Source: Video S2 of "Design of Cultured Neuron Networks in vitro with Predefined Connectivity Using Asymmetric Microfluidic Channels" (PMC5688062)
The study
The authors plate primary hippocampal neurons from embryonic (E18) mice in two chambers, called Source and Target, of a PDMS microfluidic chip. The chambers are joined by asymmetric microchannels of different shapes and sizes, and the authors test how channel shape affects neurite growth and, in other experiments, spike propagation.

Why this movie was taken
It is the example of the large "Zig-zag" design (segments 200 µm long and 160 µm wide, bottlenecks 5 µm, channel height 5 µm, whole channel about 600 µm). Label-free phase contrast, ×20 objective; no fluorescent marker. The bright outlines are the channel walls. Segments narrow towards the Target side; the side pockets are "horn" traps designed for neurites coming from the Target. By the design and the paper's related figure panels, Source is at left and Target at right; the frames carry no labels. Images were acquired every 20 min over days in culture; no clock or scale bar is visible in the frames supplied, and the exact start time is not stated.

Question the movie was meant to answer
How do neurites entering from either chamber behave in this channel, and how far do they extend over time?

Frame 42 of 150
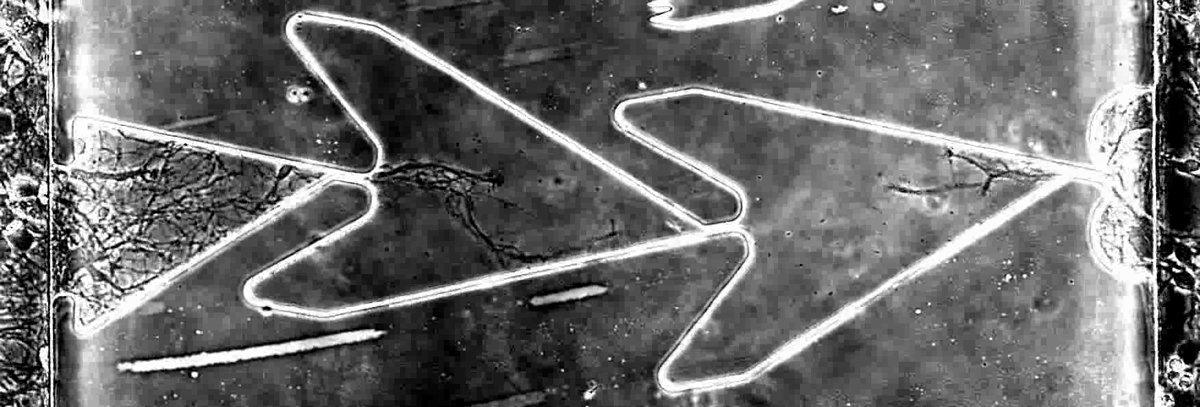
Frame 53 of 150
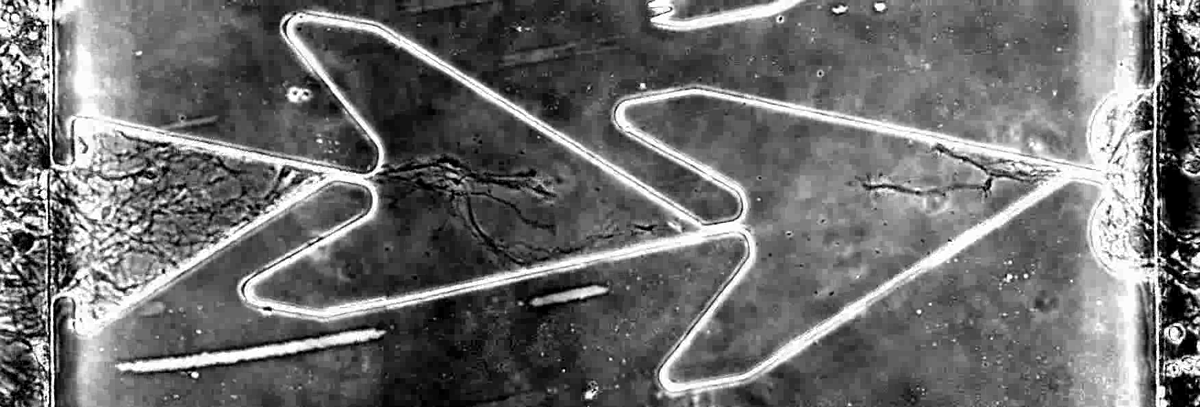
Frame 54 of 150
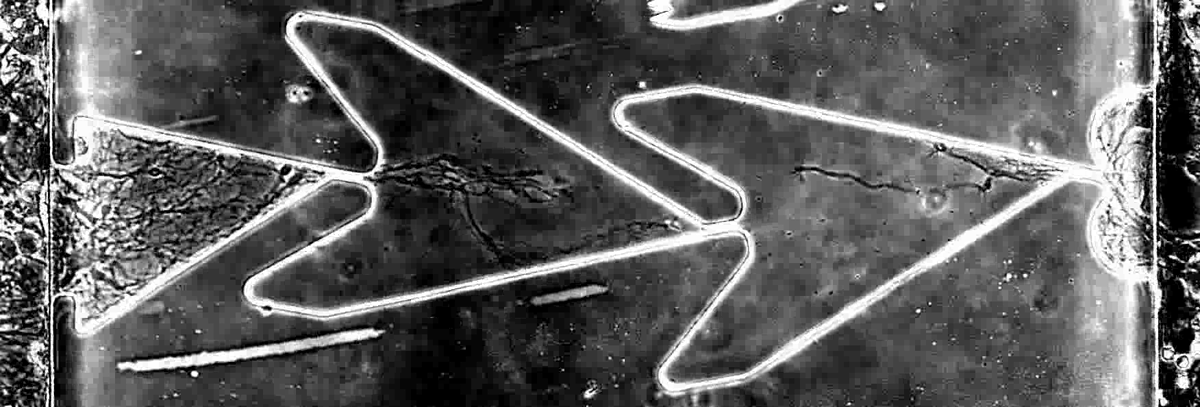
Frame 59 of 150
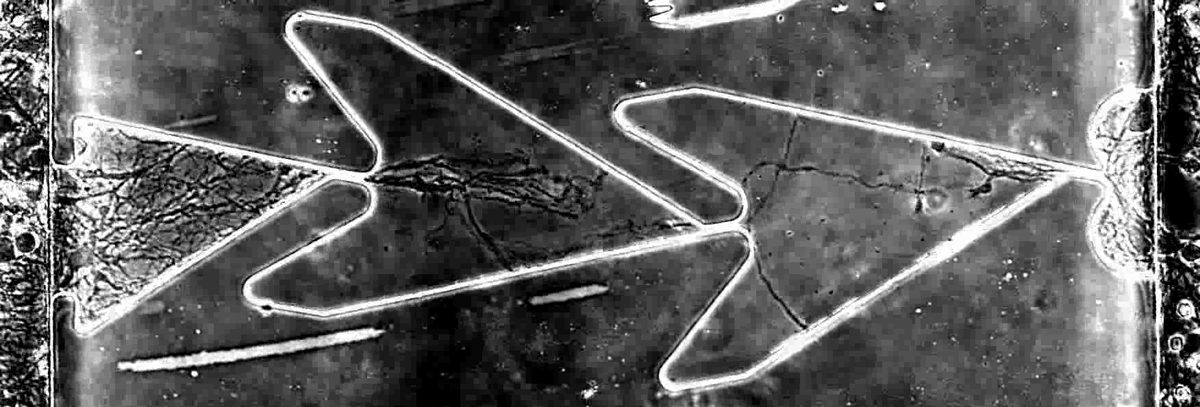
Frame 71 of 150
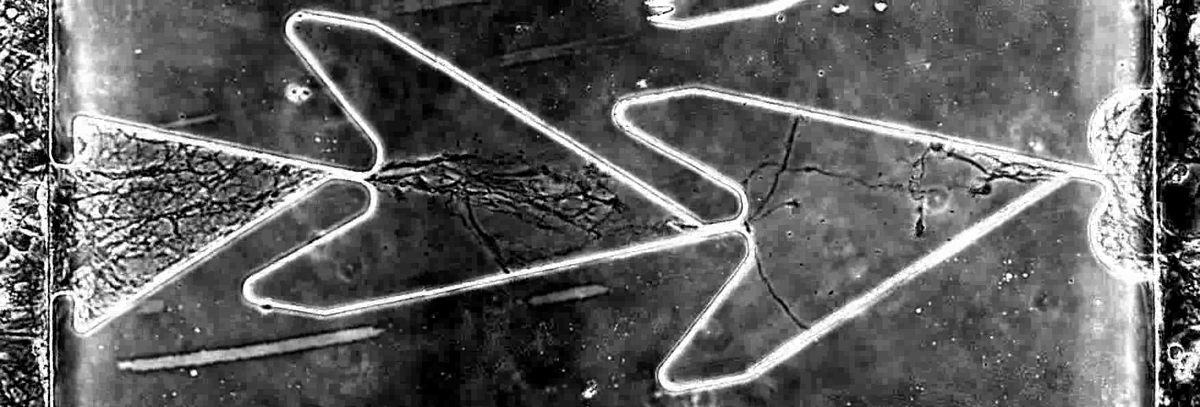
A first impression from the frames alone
The probable pioneer shaft swells at the wall, then breaks after followers have established another route. Seen: the strand follows the course of the first Source leader to the lower wall (frames 39 to 42) and stays there for roughly a day. A dark swelling becomes conspicuous at its wall contact by about frames 103 to 120, and the span is gone by frame 124. By then many Source neurites reach the second bottleneck by the upper, more direct route. Inference: the pioneer's oblique path may be pruned, or pulled off by tension, once a shorter bundle exists. Focal swelling before loss is also compatible with transport failure and local degeneration.

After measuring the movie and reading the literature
Nerve bundle foot creeps along channel wall
In one channel, a slanting bundle of nerve fibres did not swell and snap: its foot crept about 11 micrometres along the wall over roughly 20 hours towards the shortest path, while its lower part faded gradually and its upper part remained.

What cannot be tested comes first. No force, label or cut is available, and single fibres cannot be followed through the lower part of the strand, so the cause of the change is inference. This is one strand in one channel.

The first neurite out of the first bottleneck reached the lower wall by about frames 26-34. Followers joined it, and a branch ran along the wall to the second bottleneck by about 52-56. The strand lies on the leader's course, as the reader said, although the leader's own shaft cannot be picked out of the bundle.

The reader's sequence of swelling and then breaking does not hold. The wall foot is dark from about frames 58-60, stays at 33-42 px to frame 105, and falls to 25 and then 21 px. The upper shaft is still there at frame 150, although fainter. Only the link near the wall is lost, gradually: 38 at 63-75, 17.5 at 106-115, against 18±9 in a blank patch. The drop at frame 124 cannot be told from compression noise.

The clearest behaviour was missed. The foot creeps from x=510 to 492, about 11 µm by my scale, slowing with a time constant near 9 h. It moves -0.258 px per frame over frames 62-121, while two contacts on the third segment's lower wall move -0.019 and -0.005, and chip drift is within 1.3 px. A third control in a check was on a wrong line and is withdrawn. The foot moves towards the wall point nearest the shaft anchor, as a strand under tension with a slipping foot would.

The controls support the slide as real but do not prove tension. One is already nearly perpendicular. The other is strongly oblique and does not slide; its far end was free for most of the time. The foot also stops short of the nearest point. Active growth at the wall or side pull remains possible.

Order argues against pruning as the trigger: movement starts at about 63, while the corridor before the second bottleneck fills at about 82-96. It does not exclude pruning for the late fading.

The source text passages read, Figs 2-4 and both supplements do not report it. The nearest paper opened, PMC5478281, shows tension-governed shaft zippering in explants. No repeat was seen in S1, S5 or S6, viewed by eye. It is best taken as a modest instance of known mechanics.

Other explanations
1. Pruning of the pioneer because a shorter route exists (reader): about 10%. For: followers fill the second-bottleneck corridor before the link is lost, so the order fits the loss. Against: the foot moves and the link begins to fade from about 63-85, while corridor texture is 18.8 at frame 75, 23.7 at 82, 37.7 at 89 and 48.0 at 96. The order does not exclude it for the late stage.

2. Transport failure or local degeneration: about 15%. For: a stump remains, the link thins, the upper shaft darkness also falls. Against: the foot shrinks rather than swells; a growth-cone-like process appears beside the stump at 132-150.

3. Foot moved by active growth or exploration at the wall, or by side pull from the neighbouring mesh rather than shaft tension: about 20%. Not excluded; the fibres beside the foot are unresolved.

4. Artefact: likely for the abrupt break at 124 (keyframe rhythm of about 12 frames; link at blank level). Under 3% for the slide, which is continuous through keyframes while two contacts stay fixed. Remaining probability: mixtures or unknown.

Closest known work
PMC5478281 (Šmít, Fouquet et al., eLife 2017), opened at passages, nearest. Same: axon shafts rearrange and bundle or unbundle behind the growth cones, set by tension (about 0.7 nN measured) against adhesion. Differs: olfactory explants; in the passages read I saw no foot sliding on a wall. Left as new: one measured slide of a bundle foot along a microchannel wall.
PMC11497309 (Lab Chip 2024), opened at passages: PDMS channel width, bundles, pioneers and followers, axon-substrate tension mentioned; no such slide in the passages read.
PMC4699001 (BMC Neurosci 2015), search abstract only: zippering in the same explant system.
PMC4532915, search entry only: cites classic neurite tension work.
PMC5688062: source paper.

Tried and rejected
Minimal-path tracing in a check locked to the window edge before frame 75 and its swelling area merged with the strand; replaced by checks. The segment-2 auto-track in a check locked to the wrong trough (493 to 460); discarded and re-tracked from the right start in a check. The upper-wall control of a check is withdrawn: its line was not the wall, nor was the refit in a check. The link measure cannot follow fibres after frame 106, because a blank patch scores as high. S9 rejected as a replicate (same chip). Other movies were viewed, not tracked.

